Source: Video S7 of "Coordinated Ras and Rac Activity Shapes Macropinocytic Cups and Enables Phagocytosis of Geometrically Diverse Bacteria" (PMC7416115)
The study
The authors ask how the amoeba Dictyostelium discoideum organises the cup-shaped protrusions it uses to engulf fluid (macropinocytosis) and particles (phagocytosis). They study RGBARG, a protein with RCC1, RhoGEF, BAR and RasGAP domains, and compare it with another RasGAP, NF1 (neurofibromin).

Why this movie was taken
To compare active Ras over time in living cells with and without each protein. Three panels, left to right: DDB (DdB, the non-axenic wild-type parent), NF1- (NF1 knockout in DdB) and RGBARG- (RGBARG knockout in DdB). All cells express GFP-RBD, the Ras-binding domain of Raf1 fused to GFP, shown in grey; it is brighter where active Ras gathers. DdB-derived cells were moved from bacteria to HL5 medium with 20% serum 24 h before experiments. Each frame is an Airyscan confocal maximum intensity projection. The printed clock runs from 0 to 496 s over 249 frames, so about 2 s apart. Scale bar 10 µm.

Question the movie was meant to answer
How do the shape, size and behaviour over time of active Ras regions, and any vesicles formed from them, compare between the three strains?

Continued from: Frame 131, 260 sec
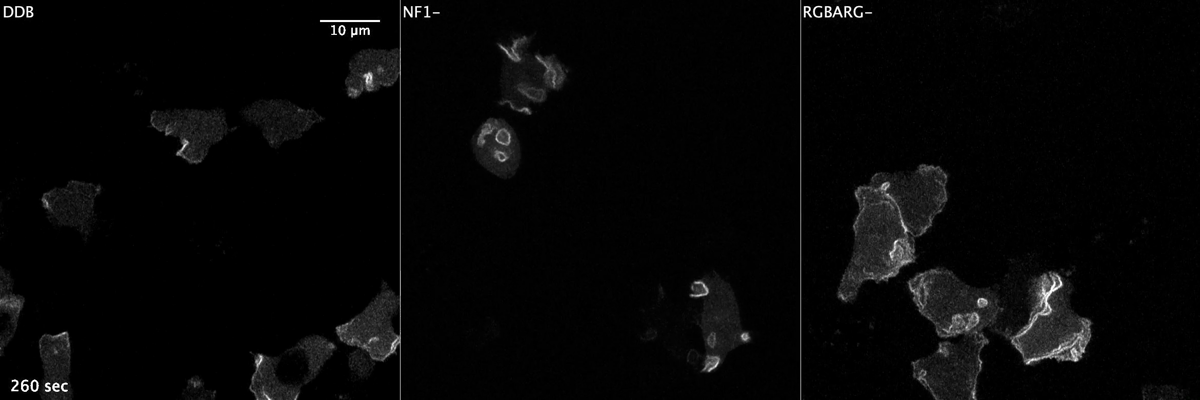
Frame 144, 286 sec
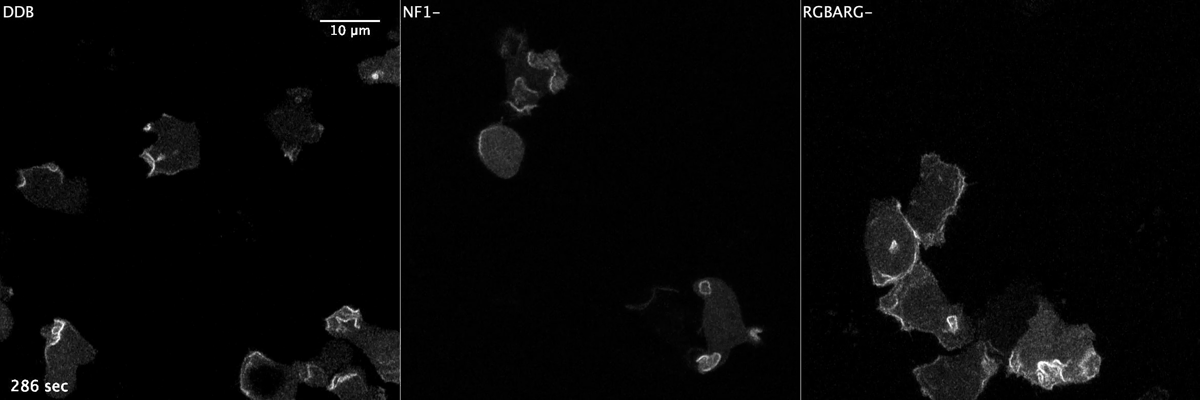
NF1- cells finish their slow cups with a quick Ras switch-off. The middle cell's two rings fade by 278 s, the larger within about 26 s of rounding up. The cell becomes rounder and its signal nearly even, probably because GFP-RBD returns to the cytosol; only a faint margin domain follows by 286 s. The lower cell's hooked cup closes into a ring, then shrinks to about 2 µm and dims, as expected if it sealed, while its opposite end opens a new loop.

RGBARG- cells still produce several outcomes from wide domains. The left cell's contact-side fold detaches as a ring about 3 µm long by 268 s, sits away from the margin and shrinks to a bright spot. In the middle cell, the 1.3 µm ring vanishes by 278 s, but the loop cluster condenses into one bright ring, by fusion, crowding or loss of neighbours. The bottom-right cell loses its long ridge by 286 s as strong folds build on the opposite side, so its Ras activity relocates.

In DdB, local domains reappear in several cells, and the upper-right ring shrinks to a spot.

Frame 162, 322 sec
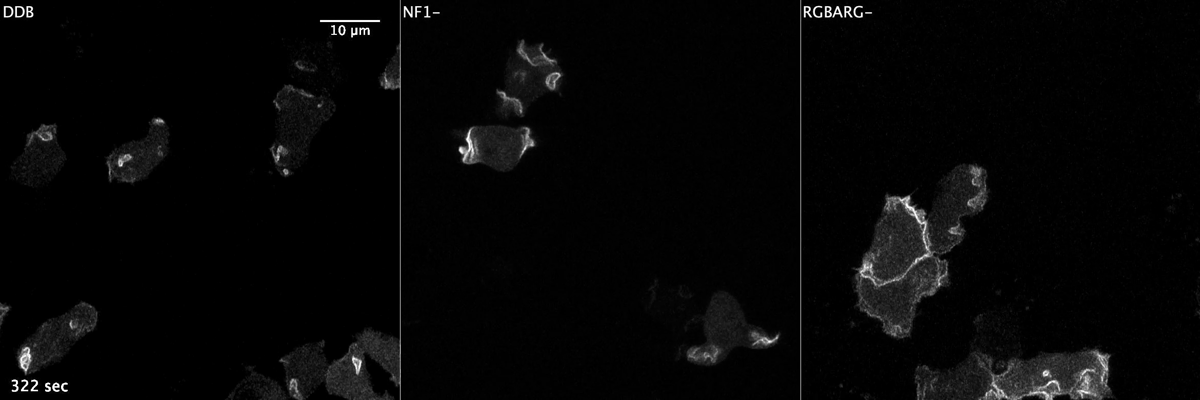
RGBARG- cells clear active Ras from internal rings while keeping it on long stretches of their surface. The left cell's spot fades from about 310 s and is gone by 322 s, and the middle cell's bright ring shrinks and vanishes by 316 s. Meanwhile the boundary between these cells becomes a continuous line over 10 µm long that extends along the left cell's free margin. Two apposed membranes add signal at the contact, so the free margin is the better evidence that Ras there is not confined. The bottom-right cell's central fold tightens into a separate ring just over 1 µm across by 314–320 s, while folds along its base and outer side stay active, another partial closure.

The middle NF1- cell restarts cup formation from a nearly blank state: one end lights up by 298 s, the opposite end by about 310 s, and the cell widens between them. The lower cell's dim ring disappears by 298 s, which fits completed Ras switch-off.

DdB can also build larger cups: the lower-left cell's fold opens into a loop 4–5 µm long at 298 s, but it flattens to a thread and fades by about 314 s without rounding up, probably a failed cup, while a second folded loop forms at the same end.

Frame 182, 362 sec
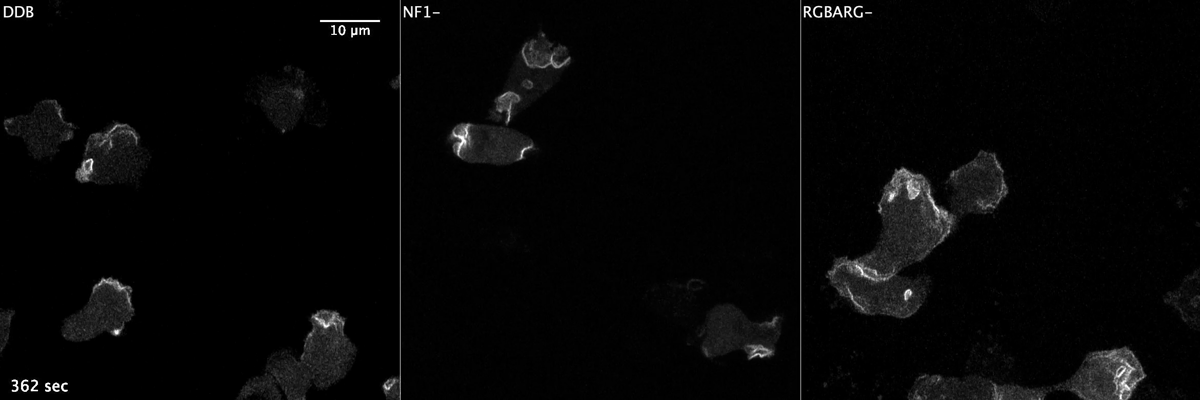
NF1- cells hold cups open for tens of seconds while DdB cells reset whole domains. The middle NF1- cell keeps both ends Ras-active throughout, folding without a clear closure. The upper cell's front spreads into a broad outline about 4 µm across, while its bright side ring shrinks to a spot and fades by 362 s. The lower cell keeps a strong line at one end to about 350 s, then switches it off by 360 s without forming a ring, so NF1 is not needed to end a domain.

In DdB, the upper-left cell rounds an arc into a ring by 336 s and loses it by 362 s. The lower-left cell's domain weakens by 348 s as its opposite end lights up, perhaps reversing its protrusive front.

RGBARG- cells again make vesicles of mixed size. One lower-cell loop, about 3 µm wide at 348 s, contracts to a bright ring near 1 µm by 362 s, probably a shrinking vesicle. As the neighbours peel apart, the freed membrane near the gap is weak, so part of their bright shared line came from two membranes lying together, but each cell keeps strong ruffles at its ends.

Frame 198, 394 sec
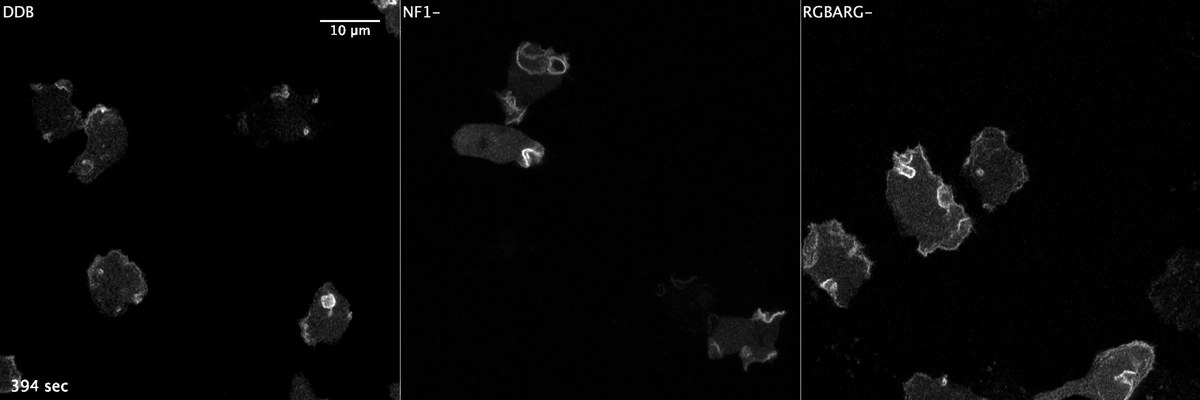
DdB and RGBARG- cells now show two ways of using a Ras-active front. In the lower-right DdB cell, the front fold tightens by 372 s, hooks into a cup by 374–376 s and becomes a ring about 3 µm across by 382–384 s, which shrinks to about 2.5 µm, set in from the margin and still lit at 394 s. The old front is left nearly blank, so probably most of that domain was internalised in one closure, and a weaker patch starts on the cell's flank from about 384 s.

The two joined RGBARG- cells separate by about 384 s, and each keeps long ruffles on its own free membrane, so widespread Ras activity is not just two membranes in contact. The upper cell's side ruffle, nearly 10 µm long, breaks by 394 s into a loop about 2 µm wide plus residual folds, while its front band buckles into a narrow loop.

The middle NF1- cell switches off one bright end between 378 and 388 s without a clear ring, as an abandoned cup would, while its opposite end folds into a V. Competition between the two domains could explain this.

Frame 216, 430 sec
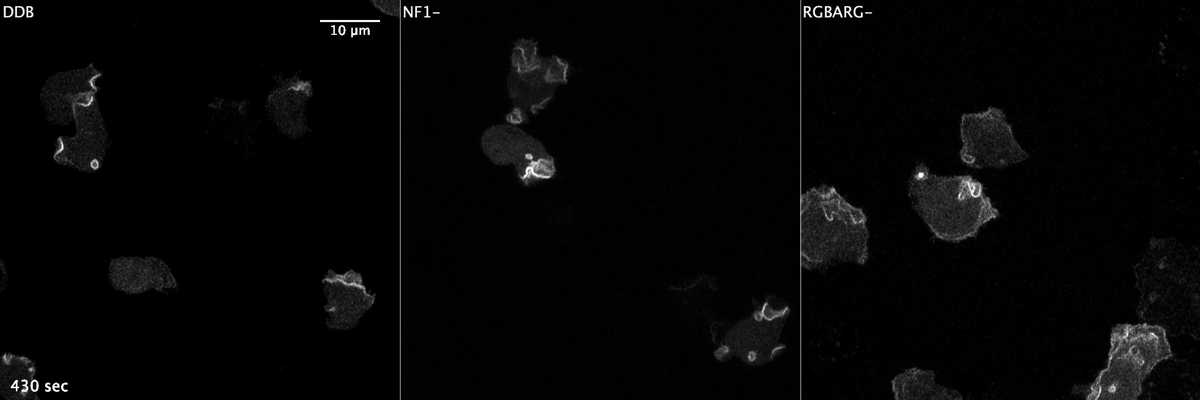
DdB cells show a complete reset here. The lower-right cell's ring dims by 406 s and is gone by 412 s, under 30 s after it closed. Its membrane stays nearly blank until about 424 s, then a band of active Ras some 6 µm wide spans one end by 430 s. The interior domain was probably internalised and switched off before a new front began. The lower-left cell also goes blank and smooths.

RGBARG- cells again struggle to finish a closure. The 2 µm side loop I described at 394 s had not sealed: it collapses by 406 s into a fold still joined to the margin, sheds a spot by 418 s and then re-forms loops. The same cell's front loop narrows and splits, leaving a tiny ring, then a spot in a retracting tip, so Ras activity alone does not keep a front protruding.

In NF1- cells, the middle cell's crowded front persists with a small ring beside it by 430 s, while the upper cell's rear fold curls into a ring by 418 s.

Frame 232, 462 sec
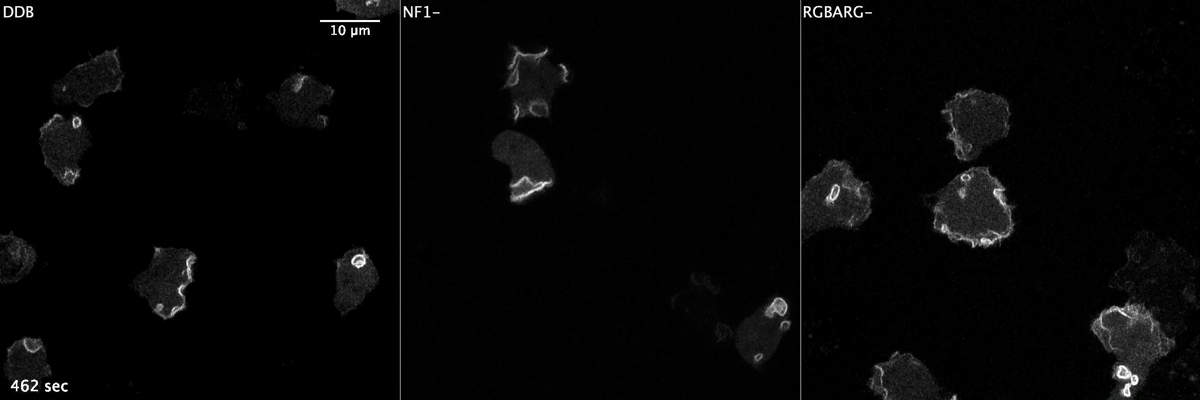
DdB cells repeat the reset-and-closure cycle here, but not all of the domain goes in. The lower-right cell's new band stays open until about 446 s, then one part curls into a cup by 450 s and leaves a bright ring near 2.4 µm, set in from a nearly blank margin, by 462 s. The other end of the band, a side hook, and a brief fold at the opposite pole both fade by about 458 s without clear rings, so switch-off at the surface probably clears the rest. The lower-left cell restarts from blank at about 440 s and builds a wavy domain some 10 µm long, so wide domains are not unique to the mutants.

RGBARG- cells draw in part of their Ras domain while the surface stays active. In the left cell, a fold closes by 452 s into a detached ring about 3 µm long, which narrows but stays lit; it may be a vesicle or a deep pocket still open elsewhere. The middle cell's cluster becomes a similar loop, then dwindles to a spot by 462 s as active Ras lines most of its margin.

The middle NF1- cell's front opens into a broad angular cup without sealing, while the lower cell's hook closes into a loop by 446 s, perhaps a large macropinosome.

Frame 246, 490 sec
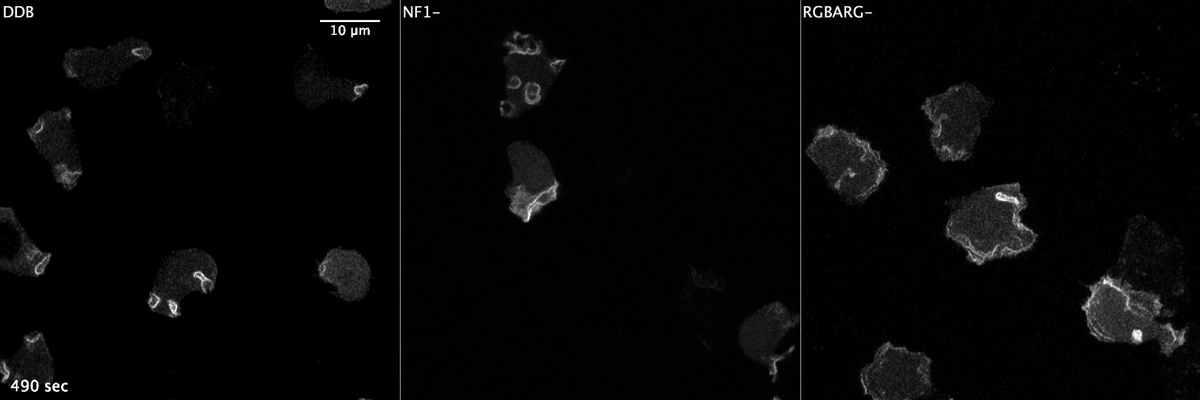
RGBARG- cells again draw in only a piece of a wide domain. In the middle cell, a margin hook curls from 466 s and tightens into a bright loop, about 4 µm long and set just inside the edge by 490 s, while a wavy Ras-active ribbon over 10 µm long persists along the opposite margin. The bottom-right cell gathers its contact-side fold into loops by about 476 s, but these unravel into a ridge by 486 s, probably a failed cup, while its chain of bright rings at the other side bunches into one compact spot by 486 s. The left cell's detached ring lengthens into a ribbon that reaches toward a margin ruffle by about 476 s, then weakens, so it may never have sealed.

DdB cells resolve width differently: the lower-left cell's 10 µm domain breaks by about 480 s into three compact cups with nearly blank membrane between them. Its neighbour's ring shrinks and is gone by 486 s as the cell rounds up, completing another cycle.

NF1- closures remain large: the upper cell develops several rings, some perhaps still open, while the middle cell's broad cup stays unsealed. The lower cell's loop fades by about 486 s.

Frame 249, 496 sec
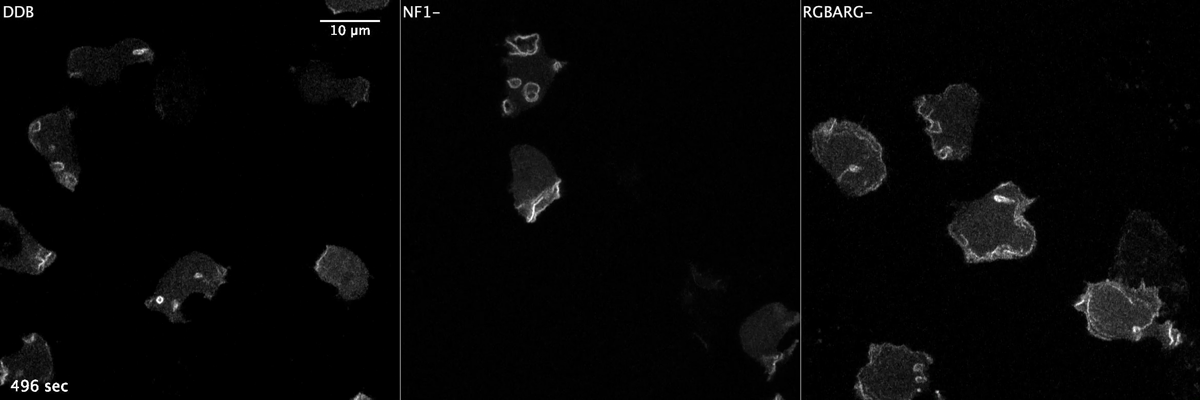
DdB cells finish with a fast resolution of several small cups. The lower-left cell's three cups go different ways within 6 s: one tightens by 494 s into a ring about 1 µm wide, probably just sealed; its neighbour dims to a spot; and the third unfolds into a short line, then a spot, more like a collapsing cup.

RGBARG- cells keep Ras active along the margin while pieces pinch off. The middle cell's loop contracts toward its inner end as its tail thins, perhaps drawing away from the surface, yet the opposite ribbon persists. The bottom-left cell curls a side fold into small rings, and the bottom-right cell's bright spot shrinks and dims, again showing that local Ras switch-off does not require RGBARG.

The upper NF1- cell's crumpled front smooths into one outline about 5 µm wide, possibly a large cup, while its rings stay lit; the middle cell's cup remains unsealed.

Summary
Dictyostelium cells use patches of active Ras to define cup interiors; in the usual model, actin pushes up the rim until the cup closes as a macropinosome. All three strains kept starting, folding and ending Ras domains. DdB cells mostly ran short local cycles: an arc rounded into a ring at 130–144 s and shrank to a spot by about 154 s, and larger rings formed by 384 and 462 s left the old front nearly blank and lost active Ras within about 30 s. NF1- cells held some broad, discrete cups much longer. The middle cell's front stayed active for about 150 s, rounded into a ring about 2.5 µm wide by 252 s and lost active Ras by 278 s, yet the same cell had dropped another broad domain in 10 s at the start. RGBARG- cells lined long margins with active Ras and pinched off pieces, as from the ruffle at 122–176 s, while other folds collapsed. Rings probably include sealed vesicles that shrink and lose Ras activity, but neither fluid nor rim actin was labelled, so sealing remains inferred.

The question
The movie answers partly. DdB domains are mostly small and brief, giving rings about 1–3 µm across. NF1- domains are discrete and can be very long-lived, often giving rings of 2–3 µm (216 and 252–260 s). RGBARG- domains are the most spread and fragmented, with several ruffles at once and rings from about 1 to 3 µm (122, 216 and 496 s). In separate cells, membrane at least 1.8 times brighter than cytosol covered about 60% of the RGBARG- margin against about 45% in the other strains, but intense stretches covered no more, so the excess is broad and mostly weak. DdB and NF1- cells also went nearly blank for tens of seconds (the middle NF1- cell from about 40 to 90 s), whereas clearly labelled RGBARG- cells hardly did. A companion movie of a PIP3 reporter shows RGBARG- patches around much of the cell edge for many minutes. This fits both proteins limiting Ras, with RGBARG also helping to keep it in one organised cup; RGBARG mutants are reported to have more Ras/PIP3 patches but smaller macropinosomes in Ax2 (PMC10806400), and NF1 mutants outsized ones (PMC4374526). The strains overlap: DdB built a 10 µm domain after 440 s, and some RGBARG- cups cycled quickly. Few cells, unequal reporter levels, cell contacts and projection prevent firm measurement of size or lifetime.

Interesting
First, rings lose active Ras without either GAP, yet RGBARG- rings in one cell differ: two went by 182–188 s while a third lasted to 208–216 s. Other RasGAPs, or unequal Ras activation, could explain this. Ring lifetime also mixes cup and vesicle: one NF1- ring was lit for about 70 s, but grew for the first 50 s and dimmed only 20 s after it looked closed. I am confident of the fading, less so of sealing; fluid dextran with tagged RasGAPs in each knockout would test it.

Second, wide domains often close in pieces in every strain: successive rings from one RGBARG- ruffle (130–176 s), three rings from one NF1- end (80–98 s), and two rings from a DdB ruffle (220–236 s). What sets RGBARG- cells apart is that much of the margin stays active afterwards. I am moderately confident; 3D imaging of RBD with an actin marker, plus RGBARG lacking its RhoGEF or BAR domain, would help.

Third, domains may compete or exhaust a shared supply. DdB cells went nearly blank before restarting (412–430 s), and the middle NF1- cell did so after its closures (278–290 s), then lit both ends. This is tentative; optogenetic Ras activation at one end could show whether the other switches off.

